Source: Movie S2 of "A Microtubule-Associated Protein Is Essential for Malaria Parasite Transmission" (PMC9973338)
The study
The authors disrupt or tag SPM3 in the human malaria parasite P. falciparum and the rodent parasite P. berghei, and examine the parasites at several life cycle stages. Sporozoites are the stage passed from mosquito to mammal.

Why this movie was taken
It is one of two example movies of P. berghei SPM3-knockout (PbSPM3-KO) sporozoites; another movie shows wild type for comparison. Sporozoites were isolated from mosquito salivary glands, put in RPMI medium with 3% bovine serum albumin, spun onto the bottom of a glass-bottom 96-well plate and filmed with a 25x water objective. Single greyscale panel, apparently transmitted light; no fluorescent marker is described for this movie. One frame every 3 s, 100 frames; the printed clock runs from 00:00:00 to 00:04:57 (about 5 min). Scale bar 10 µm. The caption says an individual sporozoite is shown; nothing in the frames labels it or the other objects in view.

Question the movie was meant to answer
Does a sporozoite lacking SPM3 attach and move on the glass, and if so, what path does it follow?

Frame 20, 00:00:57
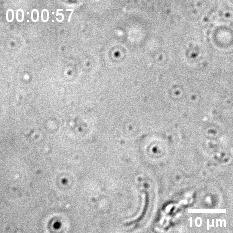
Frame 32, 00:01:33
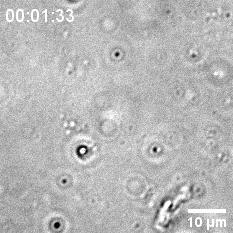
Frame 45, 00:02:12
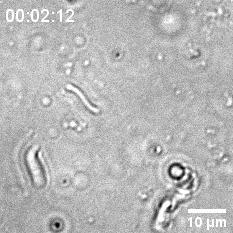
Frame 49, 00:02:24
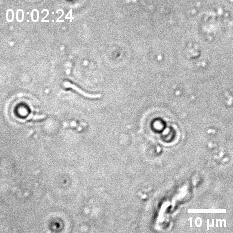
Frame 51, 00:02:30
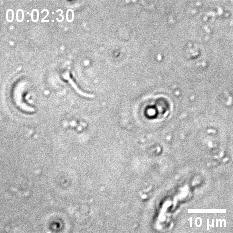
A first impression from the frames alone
Turning direction and front lifting may be linked: the only counterclockwise run holds, and the front rises only after the cell changes to clockwise. The frames show one counterclockwise run (0:57-1:09), which opens the cell's longest glide. The body straightens and bows the other way (1:15-1:21), the path becomes clockwise, and the front then rises (1:27-1:33). The three late clockwise runs (from 2:57, 3:54 and 4:39) also end with the front raised. The notes treat lifting and turning sense as separate oddities. Known: wild-type sporozoites turn mainly counterclockwise, and fewer microtubules have been linked to more clockwise turning. Inference: the body may be slightly chiral, so one face lies flat along its length while gliding on the other carries the front off the glass. One orientation fault could then give both the reversed turning and the short runs. There is only one counterclockwise run, so this is a lead.

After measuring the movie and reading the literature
Clockwise arcs end with the front lifting
In the two filmed malaria sporozoites lacking SPM3, all 14 front lifts that could be scored came after a clockwise-bent posture, while the one filmed wild-type cell circled counterclockwise and stayed flat; this resembles the known "helical gliding" of the related parasite Toxoplasma, and the source paper already calls the mutant's motion helical.

What cannot be tested comes first. Whether turning sense controls lifting needs many blinded cells, counterclockwise knockout runs in number, wild-type clockwise runs and a dorsoventral marker. Three movies, one cell each, give none of these.

A sporozoite is a crescent; the flank on the glass sets its turning direction. The wild-type cell makes 8.6 counterclockwise turns, 99 of 99 steps in one sense, at about 1 um/s, with no lift seen.

The knockout cell in Movie S2 makes five clockwise gliding runs, and 5 of 5 end with the front rising, seen as a ring and a foreshortened body. Its counterclockwise run is real: the bow is negative at frames 19-24, near straight at 25-26, clockwise by 27-28, and the front lifts at 30-32. In Movie S3, the other knockout, 7 of 7 lifts follow clockwise bows. Together, 14 of 14 scorable lifts in two cells follow a clockwise bow.

Several results cut against the reader or against a tight link. The counterclockwise run lasted about 15 s and converted, so it did not hold. It was not the only counterclockwise posture: frames 36-44 and, weakly, 75-76 are others. S3 is almost never counterclockwise, so it cannot show that such cells lift less. S3 also stayed clockwise and flat for about 90 s while nearly stalled. In the stalled S2 episode the tip may start to rise while the body is still nearly straight (frames 47-49), and a blurred disc at the tip at 23-26 is unresolved.

All 4 counterclockwise phases turned clockwise before the next lift, which hints at a fixed posture order. But only 4 of 14 lifts had such a phase before them, and only one was a gliding run, so this stays a lead.

The cycle has a name. Toxoplasma helical gliding is a clockwise arc with a half roll, apical lift and flip, and circular gliding is counterclockwise. A model paper assigns the two to left- and right-flank contact, nearly the reader's idea. The source paper scores most moving knockout cells, and about 7% of wild type, as helical, and Fig. 4G prints this movie's first arcs with the apical end arrowed. Fewer microtubules were already linked to more clockwise gliding.

I conclude that the coupling is seen in two cells and is best described as helical gliding. What the source does not state, in the passages read, is the sense of the arcs and the one switch before a lift. Roll, flank and the role of microtubule anchoring are inferred.

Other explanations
(1) Sense and lifting are unrelated defects that coincide because nearly all knockout gliding is clockwise. For: only 4 counterclockwise phases, of which one glides, one is stalled, one is weak and stationary, and one is a single landing frame. Against: all 4 became clockwise before lifting. About 17%. (2) Weak apical adhesion with flow or a neighbour lifting the front. For: particles and another cell pass (frames 40-58). Against: lifts end arcs in both movies, in different directions, without a neighbour. About 5%. (3) Focus drift. For: debris contrast reverses in S2. Against: lift is local to one end, foreshortens the body and reverses within frames. About 1%. (4) Wrong front end. For: assigned by eye; 34-56 rests on continuity to the flip at 57-60. Against: Fig. 4G arrows the apical end in this sequence (frames 5-13) and agrees. About 2%.

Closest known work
Nearest, opened: PMC3906025, T. gondii tachyzoites: helical gliding = clockwise arc with 180-degree rotation, apical end lifts, flip, repeat; circular gliding = counterclockwise. Same sequence; other species, and normal rather than mutant behaviour. Opened: PMC11631758, left-flank contact starts helical and right-flank contact starts circular gliding in Toxoplasma, close to the reader's hypothesis. Opened: PMC6669926, P. berghei sporozoites with fewer microtubules move clockwise more often, and clockwise movers are slower; no lifting in the passages returned. Opened: PMC4286792, ookinetes move in left-handed helices in 3D. Opened: PMC5438254, LIMP-tagged sporozoites fail to release the rear; different defect. Opened: source PMC9973338. Not available: PMC10499027. What is left as new: in two SPM3-knockout sporozoites, the sense of the arcs that precede lifting, and one glide that switches from counterclockwise to clockwise before lifting.

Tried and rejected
Automatic tracking of S2 locked onto debris and a floating object and was replaced by seeded segmentation; the same tracker works on the wild-type movie. S2 frames 21, 29, 35, 37 and 55 were mis-segmented or truncated, and frame 63 was not found; none is used. Mask length was too noisy in S3 to measure lift. Rejected: clockwise always lifts soon (S3, about 90 s flat); the counterclockwise run holds; it is the only counterclockwise posture; the fixed order as a full cycle every time (4 of 14). No significance test: phases within two cells are not independent and scoring was unblinded.

